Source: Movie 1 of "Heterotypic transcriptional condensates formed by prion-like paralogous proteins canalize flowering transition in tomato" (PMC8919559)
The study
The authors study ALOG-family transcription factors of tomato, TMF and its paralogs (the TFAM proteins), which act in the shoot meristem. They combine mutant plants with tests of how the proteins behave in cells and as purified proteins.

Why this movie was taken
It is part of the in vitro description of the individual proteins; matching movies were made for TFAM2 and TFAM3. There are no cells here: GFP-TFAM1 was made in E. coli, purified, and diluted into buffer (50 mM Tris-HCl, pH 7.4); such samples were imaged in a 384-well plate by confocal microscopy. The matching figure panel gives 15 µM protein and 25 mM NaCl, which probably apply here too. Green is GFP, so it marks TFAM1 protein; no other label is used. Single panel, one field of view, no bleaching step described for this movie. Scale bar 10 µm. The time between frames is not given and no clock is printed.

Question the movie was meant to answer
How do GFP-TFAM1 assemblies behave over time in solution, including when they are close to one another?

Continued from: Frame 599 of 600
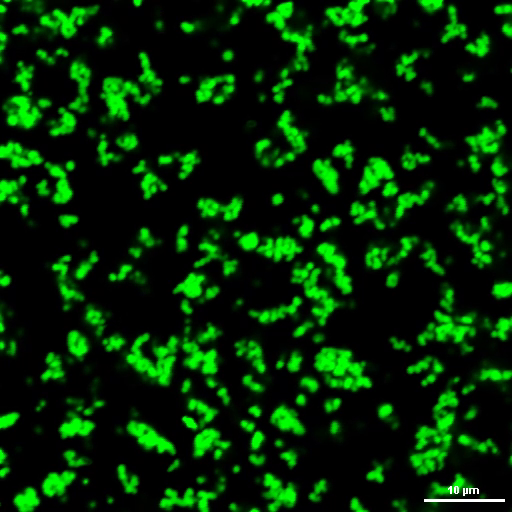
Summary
Purified GFP-TFAM1 assembles without DNA, cells or partner proteins, so its own contacts, perhaps helped by the GFP tag and low salt, are enough. By frame 1 the protein is already in compact units about 1 µm across, joined into chains, branches and lumps; their formation was not filmed. The clusters then gain ready-made pieces that move freely in the buffer before docking. Large captures come at frames 16–39, including a piece that closes a ring and a branched chain in the upper part of the field, and again at frames 147–175. Single small units are added at frames 85, 113, 211, 299 and 330, some end-on, which lengthens chains. Other pieces stop in open space (frames 184, 288, 457, 462), probably on the well bottom. A last piece lodges between two clusters from about frame 591. No break-up or rounding appears. TFAM1 units therefore probably adhere and become pinned, to each other and to the well bottom, with little protein flow across contacts.

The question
Close GFP-TFAM1 assemblies can join into longer or more branched, filament-like bodies, but they do not visibly coalesce into rounder ones. If fusion means lasting attachment, it is seen; if it means liquid merging, it is not. The pieces captured by frames 16–39 keep their kinks, lobes and open ring to frame 599, and the pair joined at frame 330 keeps its waist. In the companion GFP-TFAM3 movie, touching droplets do become rounder over a few hundred frames, so relaxation of that kind would have been visible here if it were as fast per frame. This favours gel-like or solid-like TFAM1. Not every encounter binds (frames 77, 171–183, 276–287, 424–426). Without a frame interval, and with most neighbours pinned, a very viscous liquid remains possible.

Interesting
1. Large clusters look like packs of discrete units. Their internal notches are easier to see at frames 435–599 than at frame 1, probably because bleaching reduced clipping. Droplets may form first, harden at about 1 µm, then aggregate. Confidence is moderate; unsaturated imaging from the moment of dilution would test it.

2. Protein exchange looks slow. Small bodies persist beside large ones here, and in the companion bleaching movie of GFP-TFAM1, bleached zones stay dark and sharply edged, regaining only about a tenth to a fifth of their lost signal over 300 frames. Confidence in low mobility is moderate to high, though that movie is clipped too. In plants, reactive oxygen species promote condensation of the relative TMF (PMC13335883), so adding a reductant or mutating cysteines could show whether crosslinks cause the arrest.

3. Several free pieces touched or passed a cluster without binding, and some then stopped in open space. Sticking between assemblies may be inefficient, with surface capture a competing fate. Confidence is moderate, because any one encounter may have missed in depth. Passivated wells, three-dimensional imaging and a salt series would separate these possibilities.

